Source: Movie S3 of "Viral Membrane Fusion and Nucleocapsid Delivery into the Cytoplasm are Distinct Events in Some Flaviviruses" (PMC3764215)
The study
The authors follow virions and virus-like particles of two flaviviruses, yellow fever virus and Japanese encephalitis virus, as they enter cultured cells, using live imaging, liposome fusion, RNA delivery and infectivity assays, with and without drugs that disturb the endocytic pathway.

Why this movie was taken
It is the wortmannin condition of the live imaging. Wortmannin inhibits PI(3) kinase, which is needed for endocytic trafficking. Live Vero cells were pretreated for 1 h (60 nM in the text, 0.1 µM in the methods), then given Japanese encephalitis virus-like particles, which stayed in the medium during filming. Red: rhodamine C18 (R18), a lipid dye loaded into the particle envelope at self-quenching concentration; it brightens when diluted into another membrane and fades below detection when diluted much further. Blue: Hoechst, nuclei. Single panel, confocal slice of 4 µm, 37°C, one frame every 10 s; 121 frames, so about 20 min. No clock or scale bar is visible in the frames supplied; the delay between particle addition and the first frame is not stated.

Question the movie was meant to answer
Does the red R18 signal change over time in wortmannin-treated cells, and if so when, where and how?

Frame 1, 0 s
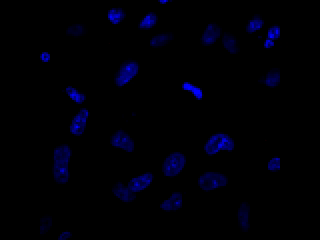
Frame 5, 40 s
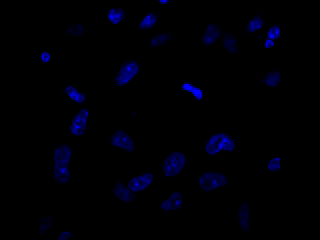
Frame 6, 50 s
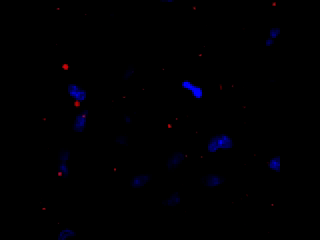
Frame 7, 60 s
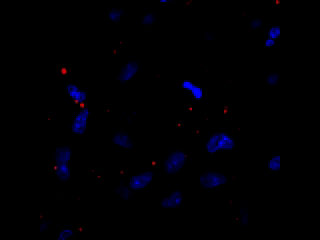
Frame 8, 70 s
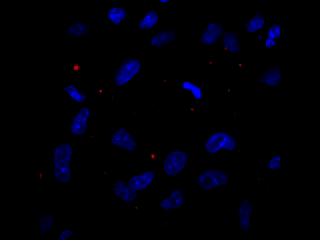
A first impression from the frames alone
An R18 patch grows beside a faint extranuclear Hoechst speck that was there before the particles. Seen: the close-ups at 0-40 s and again at 50-120 s show a very faint Hoechst speck outside any nucleus. From about 600 s an irregular R18 patch appears next to or around it, and it is clearest at about 890 s. The speck and patch keep the same place to the end. Known: Hoechst can stain micronuclei and engulfed DNA, and weakly basic dyes can be trapped in acidic organelles. Inference: the patch may be forming at a pre-existing lysosome or late endosome, or an autophagic or phagocytic body that already held Hoechst or DNA. If so, some R18 would reach a degradative or acidic compartment despite wortmannin. The notes do not mention this speck. Chance proximity, or fine mixing between channels, could also explain it.

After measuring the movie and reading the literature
Viral lipid dye gathers beside older blue specks
At one site in drug-treated cells a faint blue speck outside the nucleus was there before the virus-like particles arrived, and a ragged patch of their red lipid dye later built up beside it; similar pairings in the paper's other two movies suggest this is more than chance and not an effect of the drug, but what the speck is was never tested.

No organelle marker exists in these movies, so the key part of the reader's interpretation, that dye reaches a degradative or acidic compartment despite wortmannin, cannot be tested. What can be tested is whether the speck is real, whether it comes first, and whether the pairing exceeds chance.

The speck is real. Before particles are visible, a small blue spot lies in the cytoplasm between two nuclei. It lasts through frames 1-13, usually at peak blue 20-34, with no red around it. It nearly vanishes in frames 18-42, then returns and stays. It keeps its place relative to the adjacent nucleus, which suggests but does not prove that it is one object.

R18 first appears there at frames 45-57 and grows to a plateau near frame 81 as a ragged cluster. Blue and red interlock but their centres are about 3 px apart. Bleed-through at other red spots is weak and centred on the red; here blue comes first and is displaced. Focus alone cannot create the patch, because the speck was as bright at frames 8-10 with no red; but blue returns as red begins and the two fluctuate together, so height probably shapes the onset.

Is it chance? At this site alone the evidence is moderate: P 0.015 for a local red peak, calibrated on points at the same distance from nuclei, and the top 4% for absolute red. Pooled over three movies, 7 of 17 early blue candidates become local dye peaks, against 1.4 expected; without this site, 6 of 16 against 1.3. Against this: an earlier 16-speck test was null (P 0.33), the detection rule was loosened after a first pass, several specks in the other movies were already faintly red, only 1 of 2 blue bodies under wortmannin gains dye, and 33 of 35 late red sites in this movie have no early speck.

The best reading is ordinary endocytosis: dye gathers in a juxtanuclear endosome/lysosome neighbourhood that already held blue material (inference, about 50%). A micronucleus, an autofluorescent body or plain chance remain open. Since the pairing also occurs with nocodazole (5 of 12) and without drug (1 of 3), it is not specific to wortmannin.

The paper does not describe it in the text read or in Figures 1-5, 8 and S4, and leaves the wortmannin compartment unidentified. The nearest known work, dengue fusing in Rab7 late endosomes, makes the result unsurprising. It is a modest lead for a LysoTracker or LAMP1 repeat.

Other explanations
1. Chance proximity at this one site: about 25%. For: absolute red in the top 4-5% only, 33 of 35 red sites have no early speck, 1 of 2 under wortmannin. Against: repeat across movies.
2. Height or focus within the 4 µm slice makes the apparent growth: about 15% as the whole story, probably a contributor to the onset. For: blue returns as red starts (frames 45-48) and they co-vary (difference rho 0.47). Against: the speck was equally bright at frames 8-10 with no red.
3. A micronucleus or engulfed DNA, with the dye in adjoining endosomes: about 10%. For: compact blue, 3 px offset. Against: extra blue blobs at (122,114) and (127,119) during focus changes suggest a group; not decisive.
4. Autofluorescent residual bodies: a possible identity for the speck, especially in S2 where some are faintly red early. Red autofluorescence cannot explain this patch, since red is 0 while blue is bright.
5. Bleed-through, codec mixing, noise: under 3%.

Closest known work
PMC2592694 (opened in passages) is the nearest: single dengue particles carrying DiD pass from Rab5 to Rab7 endosomes, in the periphery and perinuclear region, and fuse mainly in late endosomes. Same: flavivirus lipid dye released in late endosomes. Differs: markers identify the organelle; no Hoechst body or wortmannin imaging in the passages read. Left as new: only that some pre-existing extranuclear blue specks coincide with later dye patches, one of them under wortmannin.
PMC3764215 (source, opened): same data; leaves the wortmannin compartment unidentified.
PMC4635454 (opened in passages): JE and West Nile particles, lipid mixing favoured by late-endosomal BMP and PI(3)P; no speck.
PMC6756094 (abstract only): a fluorescent basic drug trapped in acidic vesicles; not Hoechst.
PMC5026700 (abstract only): late endosomes fuse with existing lysosomes to form endolysosomes.
Open-access title/abstract searches returned no report of the same pairing.

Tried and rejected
Red-to-blue bleed-through as the source of the speck: rejected. Blue-to-red leakage: rejected. Drift of an unrelated speck: not supported. First 16-speck test on absolute red matched for distance: null, P 0.33. Hand-picked isolated set, Fisher P 7e-7 without the index site: set aside because it was chosen after looking and its null was uncalibrated; replaced by a check. Automatic detection crashed on an edge candidate and was rerun with looser thresholds. Special timing at this site: rejected, other patches rise over the same period or later. Speck as a requirement for a patch: rejected, 33 of 35 red sites lack one.

